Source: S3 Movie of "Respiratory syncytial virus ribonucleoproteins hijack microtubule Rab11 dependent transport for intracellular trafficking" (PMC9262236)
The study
The authors built a recombinant RSV, RSV-GFP-N, that makes a GFP-tagged nucleoprotein N alongside the normal one, so that viral ribonucleoproteins (RNPs: genomic RNA coated with N and bound to the polymerase proteins) can be filmed and tracked in living infected human cells.

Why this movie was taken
It images RNPs and the microtubule network together. A549 cells were infected with RSV-GFP-N for 18-20 h and treated with fluorescent docetaxel-647, a drug that binds polymerised microtubules. Green is GFP-N, which the paper reports in small cytoplasmic dots taken to be RNPs, in larger cytoplasmic inclusion bodies where viral RNA is made, and in viral filaments. Red is microtubules. Single merged panel, a cropped section of a longer recording; spinning-disk confocal, maximum projection of 2 planes, one frame every 0.15 s, clock from 0.00 to 7.35 s. Scale bar 5 µm. A green arrow drawn on the movie points to one RNP.

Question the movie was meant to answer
How do the RNPs behave over time, and how do their positions relate to the microtubules?

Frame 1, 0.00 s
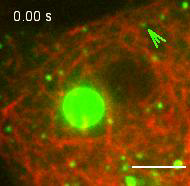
This human lung epithelial cell, 18-20 h into RSV infection, has been turned into a virus factory, with production and assembly at separate sites. Viral RNA is made in inclusion bodies, which other work describes as liquid-like condensates of N, P and polymerase. New genomes, coated with N, must then reach the plasma membrane, where virions and filaments form. An RNP is probably too large to diffuse far through crowded cytoplasm, so motor-driven transport along microtubules is an obvious candidate. Filming every 0.15 s can separate fast directed runs from confined jiggling, and the microtubule label shows whether runs follow tracks. Docetaxel also stabilises microtubules, so the network may be less dynamic than normal.

At this moment the cell holds one large inclusion body, about 4 µm across and packed with GFP-N; its smooth, round outline fits a liquid droplet. Microtubules pass around it and form a dense mesh out to the cell edge, sparing a rounded area beside it that may be part of the nucleus. Small GFP-N dots, the presumed RNPs, are scattered through the cytoplasm, several on or beside microtubules. The arrowed RNP is a faint dot near the cell margin. In so dense a mesh, overlap alone cannot prove attachment, and one frame cannot show motion.

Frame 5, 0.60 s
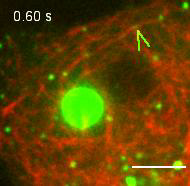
The arrowed RNP has left its spot and is moving in one direction, which is what motor-driven transport would look like. It covers roughly 0.8 µm in 0.6 s, about 1.3 µm/s, parallel to the cell margin and without reversing. That is within the range known for kinesin and dynein cargoes, but microtubule polarity is not visible here, so the motor and the plus or minus direction stay unknown. By 0.60 s the RNP lies on a thin microtubule that now stands out and continues ahead of it, a plausible track, though a run this short does not yet prove attachment.

Most other RNPs barely move, so bulk cytoplasmic flow cannot easily explain the run. Two dots near the inclusion body shift by about 0.3-0.4 µm in a similar direction to each other, which could be slower transport or the local mesh moving. The inclusion body stays round and nearly in place, and no RNP is seen leaving it.

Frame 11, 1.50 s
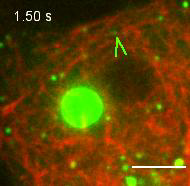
The arrowed RNP keeps running the same way, which strengthens the case for motor-driven transport. It covers about 2 µm more in 0.9 s, roughly 2.2 µm/s, without a visible reversal or long pause. That is faster than in the first 0.6 s, and the run now totals nearly 3 µm, hard to explain by diffusion of so large a complex. The acceleration could reflect a change in motor engagement or less obstruction, but a faint dot makes step-by-step speeds uncertain.

The track is less certain than the last note suggested: the RNP ends slightly to the margin side of the filament that stood out then, over a poorly labelled stretch. It may have followed a neighbouring or out-of-focus microtubule.

The two RNPs near the inclusion body now draw closer, from about 1.3 to 0.8 µm apart, moving at different moments. Shared drift of the mesh therefore cannot explain both; independent local jiggling or short pulls could. Most other RNPs remain confined, and the inclusion body is unchanged.

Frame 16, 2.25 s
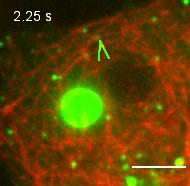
The arrowed RNP is still being carried the same way, without a visible stop or reversal. It advances about 1.6 µm in 0.75 s, again roughly 2.2 µm/s, so the earlier rise in speed has been sustained. The run now totals about 4.5 µm, strong support for processive motor transport. By the end the RNP sits on or beside a microtubule that bends inward ahead of it, so a track is plausible again; whether it follows that bend will be a useful test.

A second RNP near the margin, behind the arrowed one, hardly moves at first, then shifts about 0.5 µm in the same general direction in the last 0.3 s. This may be the start of another run, and would suggest that motors engage each RNP independently.

The two RNPs near the inclusion body come together and form an elongated, barely resolved pair. Fusion, tethering or simple overlap in the projection could each explain this. The inclusion body is unchanged.

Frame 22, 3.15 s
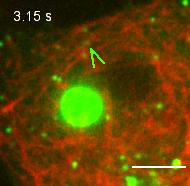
The arrowed RNP is still being carried but has slowed and turned inward, as expected of cargo on a curved track. It advances only about 1 µm in 0.9 s, slowest from about 2.4 to 2.85 s, then steps forward faster at the end. Its path now angles away from the margin, roughly along the inward-bending microtubules. This passes the test set in the last note and strengthens the case for microtubule-guided transport, although the dense mesh leaves the exact filament unclear. The slowdown could reflect a filament crossing, an obstacle or partial motor detachment; the movie cannot separate these, and movement out of the focal planes would also look like slowing.

The paired RNPs overlap as one round dot, then resolve again into two, arguing against stable fusion and fitting a brief encounter or overlap in projection. The RNP trailing near the margin stays almost in place, so its earlier shift was not the start of a sustained run. The large inclusion body is unchanged.

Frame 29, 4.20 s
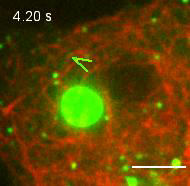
The arrowed RNP picks up pace again and is carried inward without stopping, so its earlier slowing was a temporary hindrance rather than the end of the run. It gains about 1.9 µm in 1.05 s, averaging 1.8 µm/s: about 2 µm/s until 3.45 s, easing to about 1.2-1.4 µm/s from 3.60 to 3.90 s, then back above 2 µm/s. Motors that stay engaged while drag varies along a crowded path could explain this; crossing filaments or opposing motors are possible causes of the dip, and neither is seen directly. The RNP fades toward 4.20 s, probably partly by leaving focus. It approaches the oblique microtubule running toward the RNP pair, and its path follows that filament's general slope, making it a plausible next track.

Beside the inclusion body, the dimmer RNP of the pair swings around the brighter one, and their spacing grows from about 0.4 to 0.7 µm. This further weakens the case for fusion; a loose tether or independent local motion remains possible. Other RNPs stay confined and the inclusion body is unchanged, so transport is still selective.

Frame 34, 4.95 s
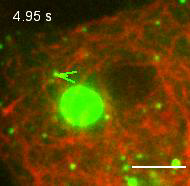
The arrowed RNP speeds up and is carried alongside the RNP pair near the inclusion body, as if its motors are now more firmly engaged or less hindered. It advances about 2.1 µm in 0.75 s, averaging nearly 3 µm/s, with the quickest stretch from 4.35 to 4.80 s at about 3.5-4 µm/s. Such speeds are high, but influenza RNPs, which also travel along microtubules, can exceed 5 µm/s in single events (PMC3120830). The path runs parallel to the oblique microtubule proposed as the next track, slightly to its outer side, so guidance by it or by a close neighbour is plausible.

At 4.80 s the arrowed RNP is only about 0.4 µm from the brighter member of the pair, and by 4.95 s the two can no longer be clearly separated; contact, passing by and overlap in projection all remain possible, and the arrow partly covers them. The dimmer member swings outward and fades, probably partly by leaving focus. The brighter one had hardly moved, so the arrowed RNP was transported to it independently. The inclusion body, still about 2 µm away, is unchanged.

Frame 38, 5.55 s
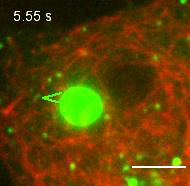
The arrowed RNP runs past the pair instead of stopping there, so its motors stay engaged and the meeting was a passing event. It covers about 2.8 µm in 0.6 s, nearly 5 µm/s, the fastest stretch of the run so far. The quickest steps, from 4.95 to 5.10 s and from 5.25 to 5.40 s, reach roughly 6-7 µm/s, and the last step falls back to about 2 µm/s. By 5.10 s the RNP is already about 1 µm beyond the brighter member on the outer side. Overlap with the pair makes its starting point uncertain, so the first step is approximate. Steps this long could come from several motors pulling together or from a carrier pulled through open cytoplasm, which the movie cannot test.

Its path bends around the inclusion body, staying about 2 µm from the edge, so the RNP is neither pulled in nor merging with it. A short, weakly labelled microtubule segment beside the pair slopes roughly along this path and could be the track, but continuous contact cannot be shown.

Both members of the pair remain behind, now about 0.9 µm apart, with the dimmer one distinct again by 5.40 s. This fits its earlier fading as loss of focus. They show no sign of being swept along, so transport remains selective for the arrowed RNP.

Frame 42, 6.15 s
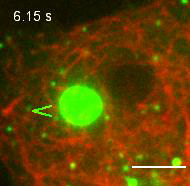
The arrowed RNP is still being transported past the inclusion body, but its fast stretch has ended. It advances about 1.3 µm in 0.6 s, a little over 2 µm/s or roughly half its previous speed, and it never stops: its steps vary between about 1.5 and 3 µm/s, slowest from 5.85 to 6.00 s. Motors that stay engaged but meet more drag or an opposing motor could explain the lower speed, although neither is visible.

Its path now diverges from the inclusion body, with the gap growing from about 2 to nearly 3 µm, so the RNP is passing the body by. It approaches the inner side of a bright microtubule bundle of roughly similar slope but is not yet on it, and no track can be assigned in the weakly labelled stretch between.

The RNP pair separates further, from about 0.9 to 1.4 µm. The brighter member dims while drifting toward the end of an oblique microtubule, and the other jumps toward the inclusion body in the last step. Moving apart argues against a tight tether.

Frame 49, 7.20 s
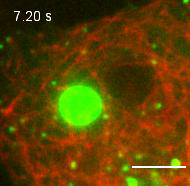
Transport is not unique to the arrowed RNP: a second RNP, lingering near the cell margin until about 6.75 s, now switches abruptly into a directed run. It moves inward about 2 µm by 7.20 s, first at about 5 µm/s and then near 3 µm/s, without a visible reversal, while its neighbours stay nearly still. Sudden motor engagement would explain this stop-to-run switch better than diffusion or local flow. It crosses a weakly labelled area, so no track can be assigned.

The arrowed RNP makes the opposite switch. It runs on at 2-3 µm/s for another 1.5 µm until 6.75 s, passing the inner side of the bright bundle without joining it, so that bundle was not its track. Then the run ends within a single frame: the dot, now without its arrow, creeps about 0.4 µm back and outward by 7.20 s, at less than 1 µm/s. Its next position is only about 0.2 µm from the last marked one, so it is very probably the same RNP. Motor release, an obstacle or an opposing motor could each end a run this way.

Of the old pair, the outer RNP fades after 6.60 s, probably leaving focus. The other stays about 1 µm from the unchanged inclusion body, without merging.

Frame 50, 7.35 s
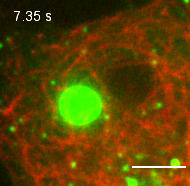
The second running RNP is still being carried inward: it advances about 0.4 µm in 0.15 s, roughly 3 µm/s, while an RNP just ahead of it at the edge of the microtubule-poor rounded area stays put. It dims as it nears a microtubule arching over that area, a plausible track, though it may also be leaving focus.

The dot that is probably the arrowed RNP creeps outward by only about 0.2 µm more, so its run has not resumed. The inclusion body is unchanged.

Over the whole movie, most RNPs stay confined while a few make fast directed runs; the arrowed one covered about 15.6 µm in 6.75 s, averaging 2.3 µm/s. Its speed varied from about 0.5 to 7 µm/s, but it made no lasting stop before the run ended. Such selective, processive motion, partly along visible microtubules, strongly suggests motor transport. Continuous attachment was not shown, the motor remains unknown, and proving microtubule dependence would require disrupting the network.

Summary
This infected lung cell appears to keep viral RNA synthesis in a large inclusion body while single RNPs move through the cytoplasm, mostly by local jiggling and occasionally by fast transport. From 0.00 to 2.25 s the arrowed RNP ran about 4.6 µm parallel to the cell margin. It then turned inward, slowed to about 0.5-1.3 µm/s until 3.00 s, and regained about 2 µm/s by 4.20 s. A faster stretch, with steps of up to 6-7 µm/s, carried it past an RNP pair and around the inclusion body by 5.55 s. It continued at 2-3 µm/s until 6.75 s, about 15.6 µm in all, when the run ended abruptly; what is very probably the same RNP then crept slowly back and outward until 7.35 s. A second RNP near the margin switched into a directed run at about 6.75 s. The paired RNPs met, overlapped and separated without stable fusion. The inclusion body stayed round, drifting only about 0.4 µm. Motors on microtubules probably drive the runs, although no motor was imaged.

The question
The movie answers this partly. It shows two behaviours clearly: most RNPs stay confined for 7 s, while a few make fast, directed runs of uneven speed (arrowed RNP, 0.00-6.75 s; second RNP, from 6.75 s). The link to microtubules is suggestive. The arrowed RNP lay on or beside filaments from 0.60 to 1.20 s and from 2.25 to 3.00 s, turned with inward-bending ones by 3.15 s, and ran parallel to an oblique one from 4.20 to 4.95 s. Its track was unclear around 1.50 s and over most of 4.95-6.45 s, which includes its fastest steps. In so dense a mesh, projected from two planes and bound by a stabilising drug, proximity cannot prove attachment. The study's companion movies support dependence: directed runs were about ten times more frequent in the minute-long recording of a DMSO-treated cell than in that of a nocodazole-treated cell, though this compares one cell of each. Motor inhibition would be needed to identify the motor.

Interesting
The second runner had mostly lingered near the margin, with a brief shift around 2 s, before its sudden run, and the arrowed run ended just as suddenly. Both RNPs may ride carriers that gain or lose motors: other work reports that RSV RNPs colocalise with Rab11a and lose directed movement when it is depleted (PMC13456277), and influenza RNPs also use Rab11 recycling endosomes (PMC3120830). The switches are clear; Rab11a is not labelled here, so its role in them is a guess. Test: film RNPs, Rab11a and microtubules together and ask whether runs start and stop as RNPs gain and lose Rab11a vesicles.

The arrowed RNP is faint, while several brighter dots barely move. Bright dots might be RNP clusters that are anchored or harder to transport. Confidence is low, because motion blur and focus also dim moving dots. Test: relate brightness to mobility across many tracks, with single-genome RNA labelling.

One RNP stays about 0.5-0.8 µm from the inclusion body edge, beside a microtubule, throughout, and the arrowed RNP passes without merging. The first could be tethered or awaiting transport, and released RNPs may not readily re-enter. Its persistence is clear, the meaning uncertain. Test: photoactivate N inside inclusion bodies and follow RNP exit and return.

